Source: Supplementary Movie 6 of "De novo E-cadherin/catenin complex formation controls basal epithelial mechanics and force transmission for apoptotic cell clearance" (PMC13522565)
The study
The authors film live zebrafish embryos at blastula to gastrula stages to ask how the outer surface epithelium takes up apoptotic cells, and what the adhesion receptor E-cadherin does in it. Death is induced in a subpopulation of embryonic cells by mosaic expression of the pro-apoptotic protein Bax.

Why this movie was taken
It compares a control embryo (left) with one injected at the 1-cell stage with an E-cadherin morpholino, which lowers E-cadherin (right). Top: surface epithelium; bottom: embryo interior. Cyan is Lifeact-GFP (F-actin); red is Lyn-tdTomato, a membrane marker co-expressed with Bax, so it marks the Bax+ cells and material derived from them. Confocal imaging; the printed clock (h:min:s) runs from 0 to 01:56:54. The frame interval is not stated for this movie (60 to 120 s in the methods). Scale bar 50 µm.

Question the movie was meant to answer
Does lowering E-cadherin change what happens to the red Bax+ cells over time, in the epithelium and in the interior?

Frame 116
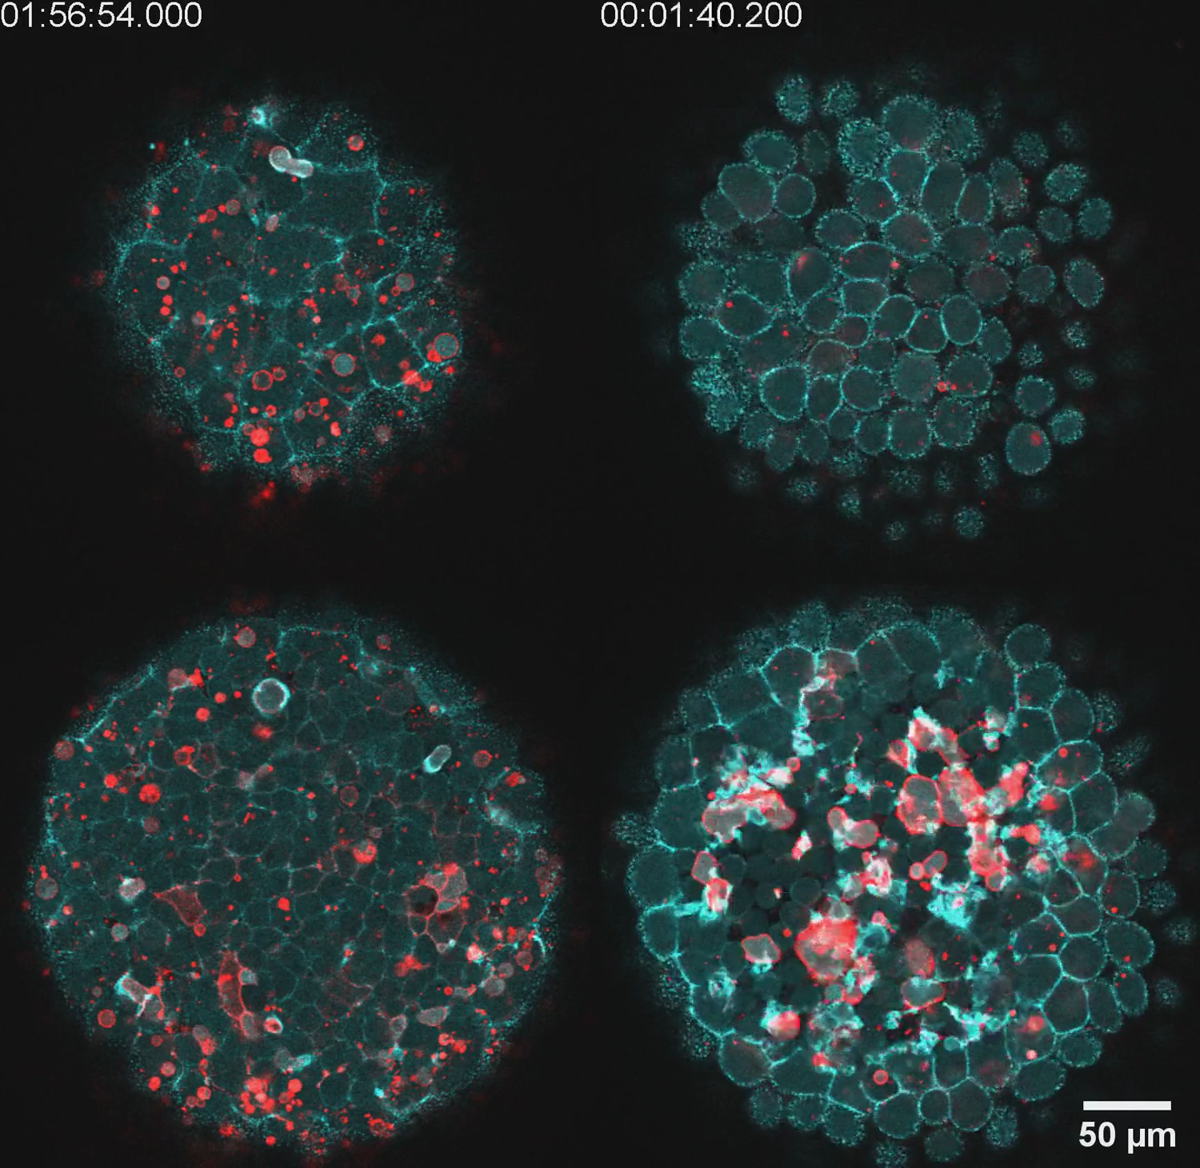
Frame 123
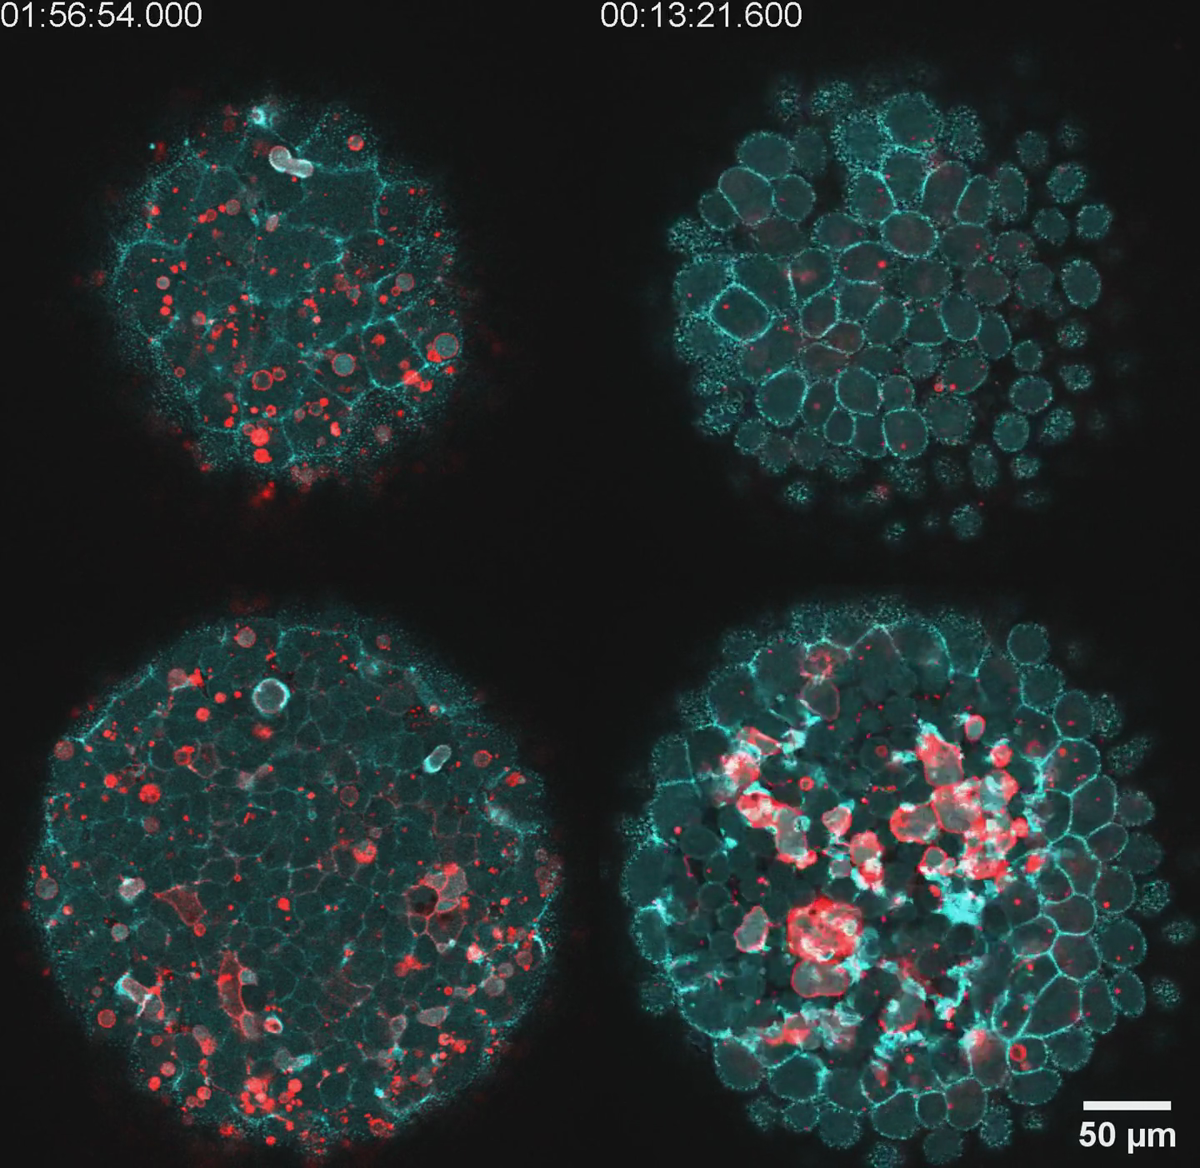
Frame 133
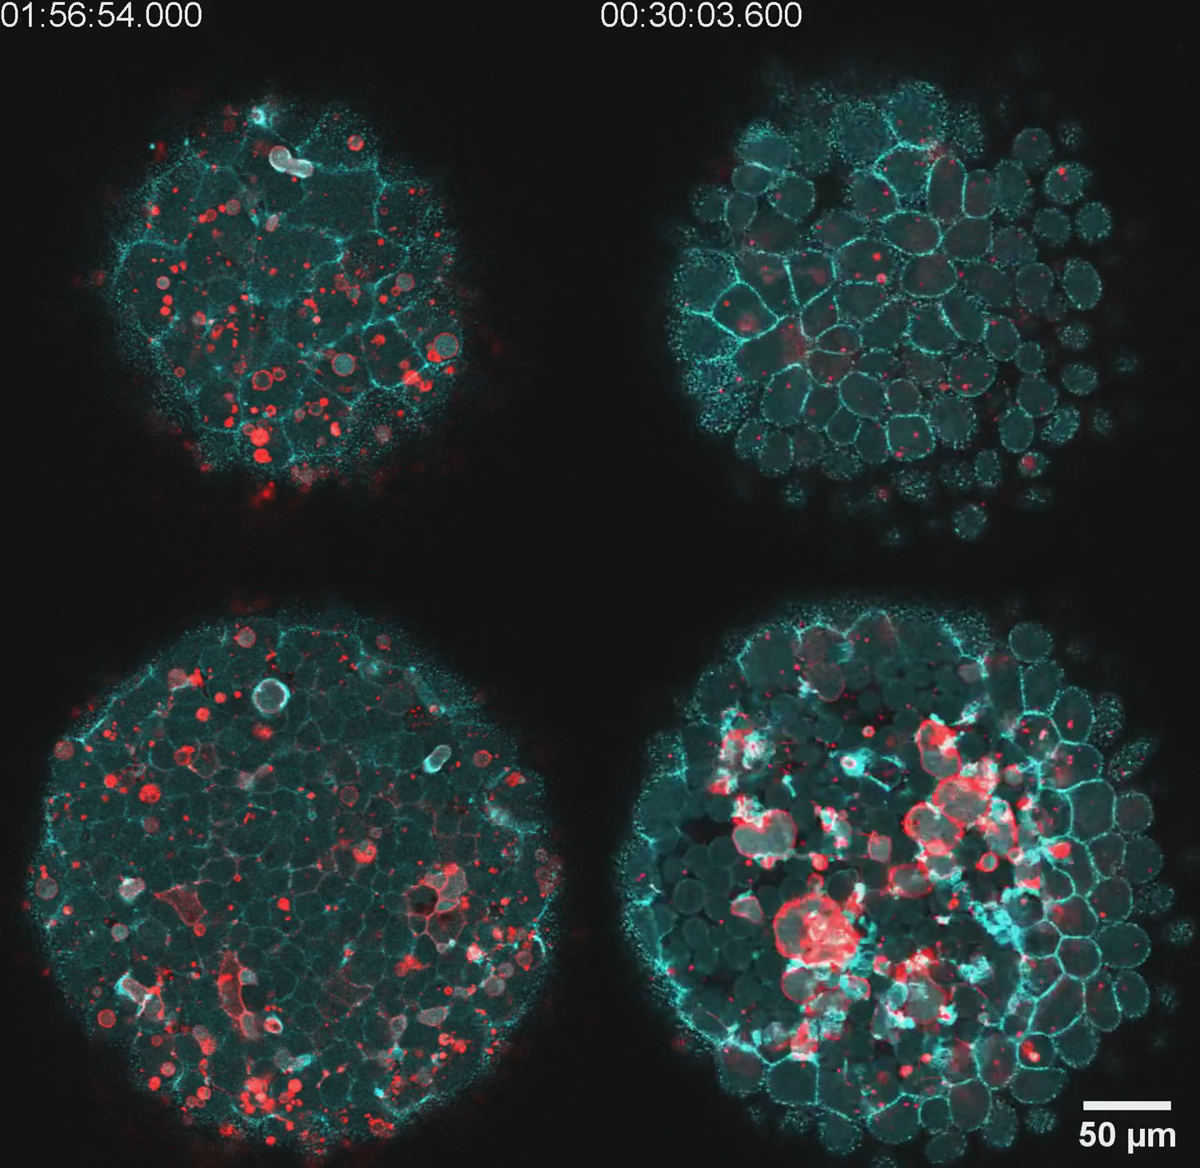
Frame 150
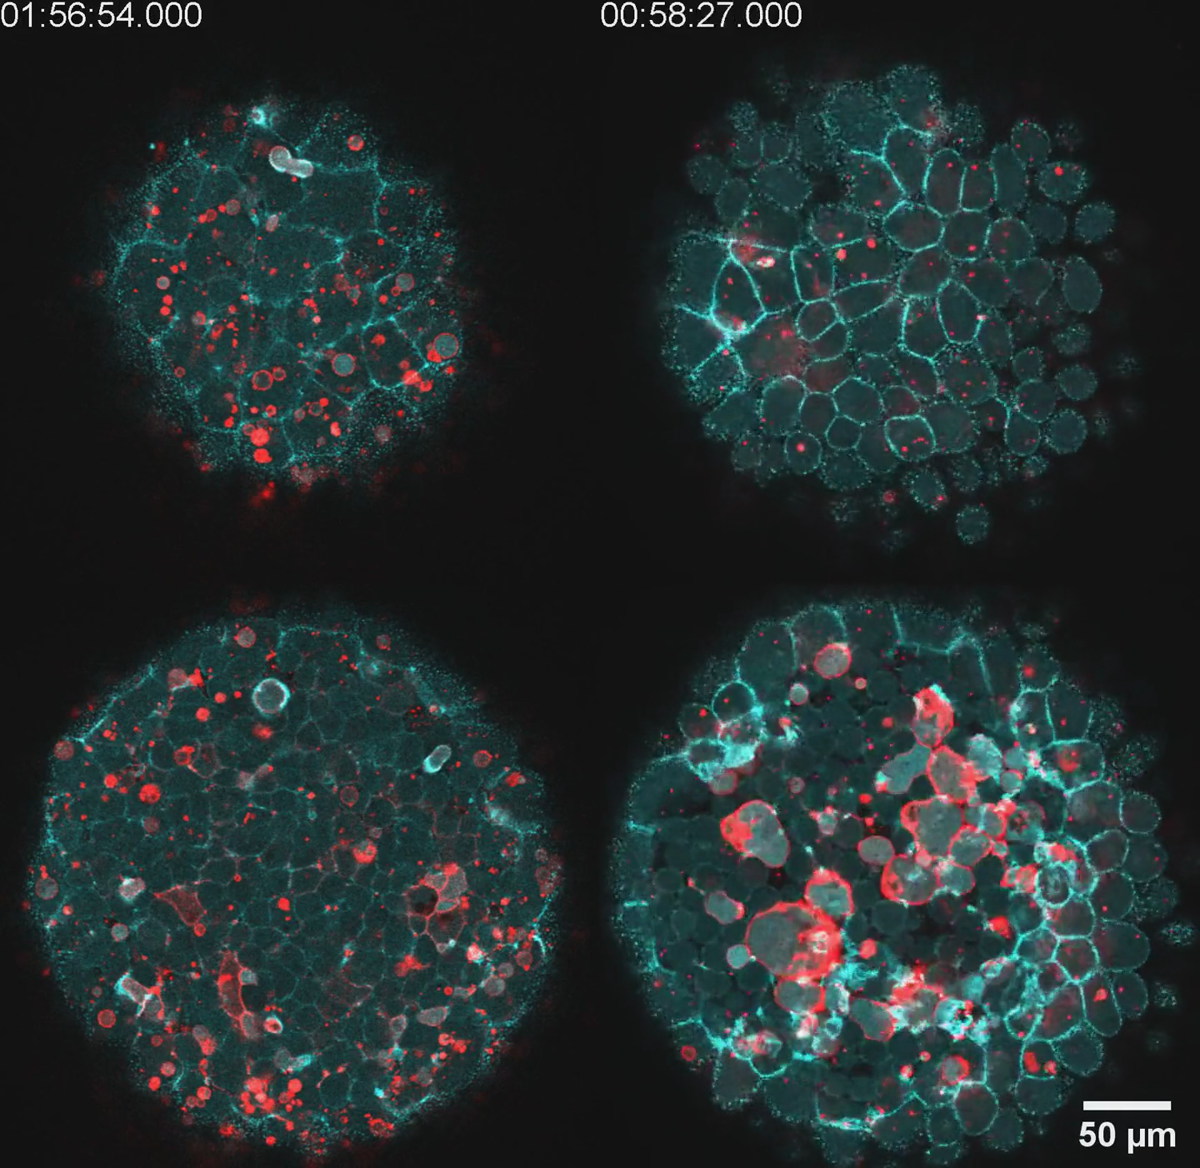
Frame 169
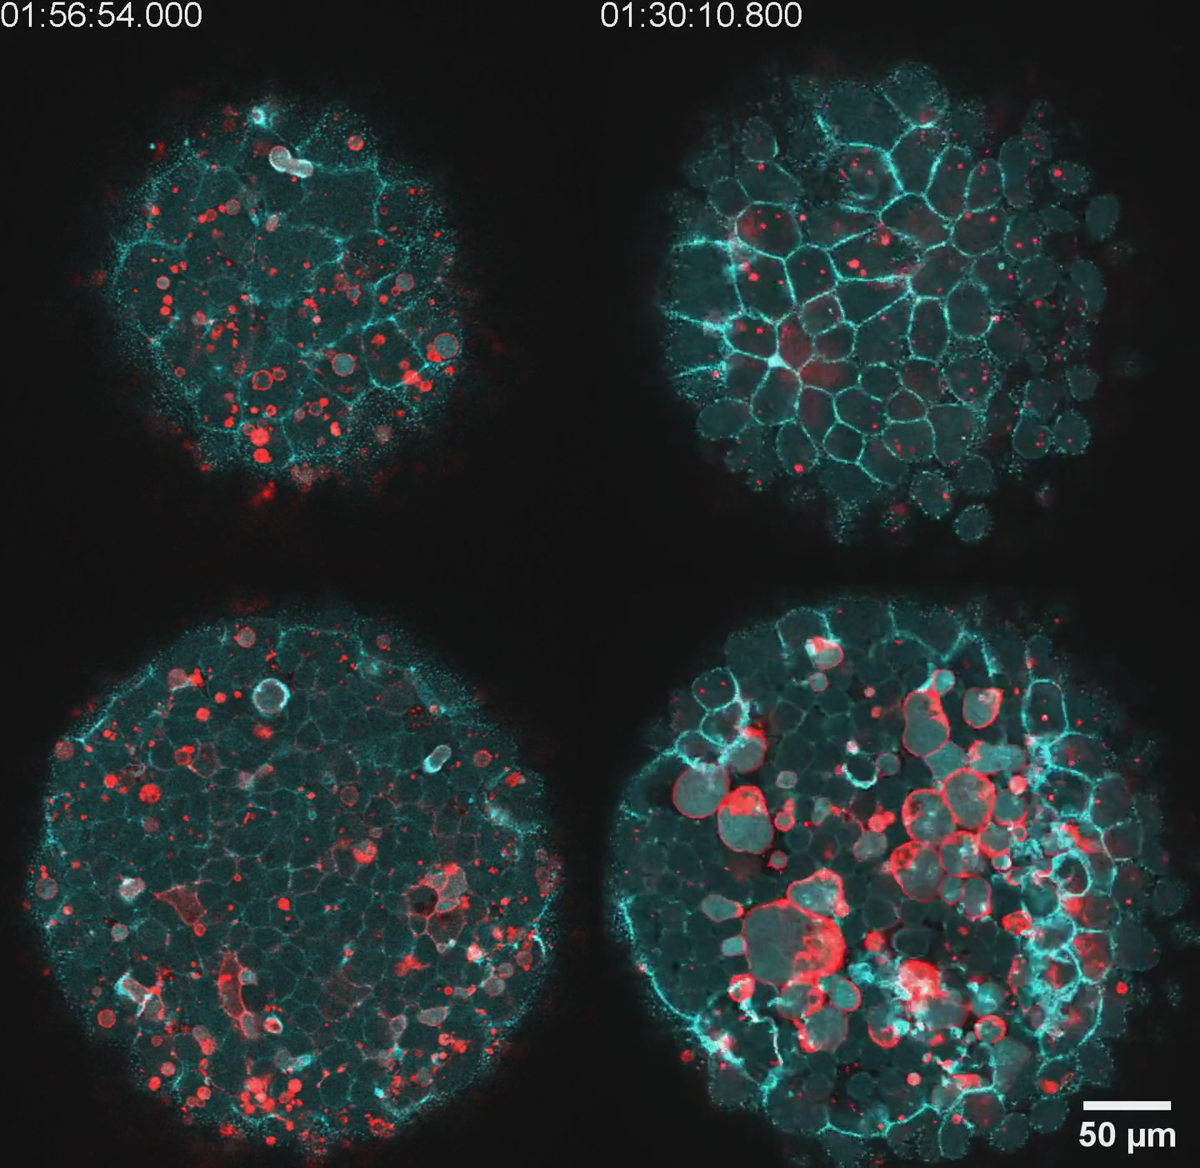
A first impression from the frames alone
A frilled, lobed Bax+ mass turns into one smooth giant cell-like body instead of fragmenting. The frames show a mulberry-like cluster of Lyn+ lobes at 0:13 to 0:30. By 0:45 to 0:58 it has become a smooth-rimmed body with one large, Lyn-poor interior and its Lyn signal compacted to one side. Apoptosis is expected to run the other way, from cell to lobes to fragments. Inference: the lobes may have fused, a blebbing cell may have retracted its blebs and recovered, or a cell may have swollen by secondary necrosis. Movement of a smooth cell into the plane is the main dull alternative, but the body keeps its place and its neighbours change in the same direction.

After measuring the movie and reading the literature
A dying cell balloons instead of breaking up
In one zebrafish embryo low in E-cadherin, the largest dying body went from a membrane-packed look to a mostly clear balloon with its inner membranes heaped on one side, but the clear pocket was there from the start, a single optical plane cannot prove swelling, and similar bodies also occur in a control embryo.

When an embryo cannot clear its dying cells, what do the corpses become? In the E-cadherin knockdown interior the largest Bax+ body was said to turn from a mulberry of lobes into one smooth giant. It is one body in one embryo in one optical plane. No z-stack, viability dye or death reporter exists for it, so volume and cause are untested.

The body is real and can be followed through every knockdown frame, without splices. The order of events needs correcting. A smooth-rimmed, Lyn-poor pocket with a granular Lyn cap is already there at frames 116-118, before the mulberry view of 119-124. The mulberry is at least partly another section through, or a turn of, a two-part body. What changes clearly is the balance: from frame 146 to 185 the section grows from about 1530 to 2780 um2 and the Lyn-poor share from 0.37 to 0.82, while summed red stays about constant.

Growth or focus? Of two hand-picked neighbours with the same form, one stays level to frame 185 and the other to frame 166, when its trace ends; shared drift therefore does not explain the giant's late growth. Several measurements go against simple swelling. Red above the giant in the epithelial panel doubles, so it rises or presses outwards. Lifeact in the pocket falls only 28%, against 13% in unlabelled cells, where a swelling sphere predicts about 60%. The neighbours do not repeat the rise in Lyn-poor share, and area is not monotonic before frame 146.

The end form, a smooth body with a one-sided Lyn patch, is not peculiar to E-cadherin loss: by eye it occurs in 4 of the 8 embryos with Bax+ cells, namely this one, the DECMA-1 embryo and its control (Movie 10), and a second morphant (Movie 9). It was not seen in four sampled frames of Movie 17. The full change was measured nowhere else.

I favour ballooning of an uncleared dying body without visible rupture (inference, about 50%), with sectioning of a turning or rising body as the main rival (about 30%). Recovery has no support. Fusion is unproven (about 12%): septa to neighbours persist, yet one cluster in the Movie 10 control seems to run together and then part, and a 20% area rise at frames 146-149 was not tested as a step.

The paper reports larger targets at endpoint and shows large smooth bodies in stills; its main figures could not be viewed. Blebbing, then necrosis if not cleared, is known. This is a modest new case of a known kind.

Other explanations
1) One fixed plane (z = -10 um stated) cutting a turning or rising two-part body, about 30% as the sole cause. For: pocket before the lobed view; red over the giant in the epithelial panel 49 to 101 while a ring around it goes 36 to 48; neighbour b2's cap turns from left to top; dilution too small. Against: enlargement continues over about 65 min while b2 stays level. Needs a z-stack; not testable here. 2) Fusion of lobes or neighbouring dying cells, about 12%. For: about a dozen separate Bax+ cells in the Movie 10 control (f20-46) gather into branched masses without evident inner red borders (f62-78) and later part as smooth ovals (f92); the giant's area rises about 20% between f146 and f149, a possible step that was not tested frame by frame. Against: red sum about constant (weak: one plane), septa to neighbours persist to f185. Saturated or bright red could hide borders. 3) Recovery of a viable cell, about 3%: no division or rebuilt cortical actin seen; inner heap never disperses. 4) Splice or repeated frames: excluded within f116-185. Saturation is about 0.3% of panel pixels or less, but was not measured inside the cap. The remaining 5% is unassigned.

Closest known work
PMC13522565 (source, opened in passages): same experiment; targets larger at endpoint when E-cadherin is lowered or blocked. What differs: no time course of one body becoming clear and large. PMC12401683 (opened at search words), nearest outside paper: apoptotic disassembly runs blebbing, protrusion, fragmentation into 1-5 um bodies, then secondary necrosis if not cleared, in cultured macrophages. What differs: here a body tens of um across enlarges in section without fragmenting or visibly rupturing, in an embryo. PMC12697764 and PMC4979437 seen as title and opening only, not opened. The fusion search returned no report of dying cells fusing with one another. Left as new: one in vivo, single-plane example.

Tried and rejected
Automatic 'clear area' detector over all Bax+ material: main knockdown clear/Lyn-rich ratio 0.24 to 1.21, but the main control also rises, 0.17 to 0.63, and in Movie 10 the detector takes in unlabelled cells (single 'pockets' up to 5330 um2) with a flat ratio (0.56 to 0.54); unvalidated, not relied on. Shared focus drift for the late growth: not supported by neighbours, of which one was traced to f185 and one only to f166. My first claim that neighbours 'do the same' was dropped: they share the form, not the rise in Lyn-poor share. My first claim of no area step was dropped: f146-149 rises about 20%. Outlines at f116-131 not used for a rate.

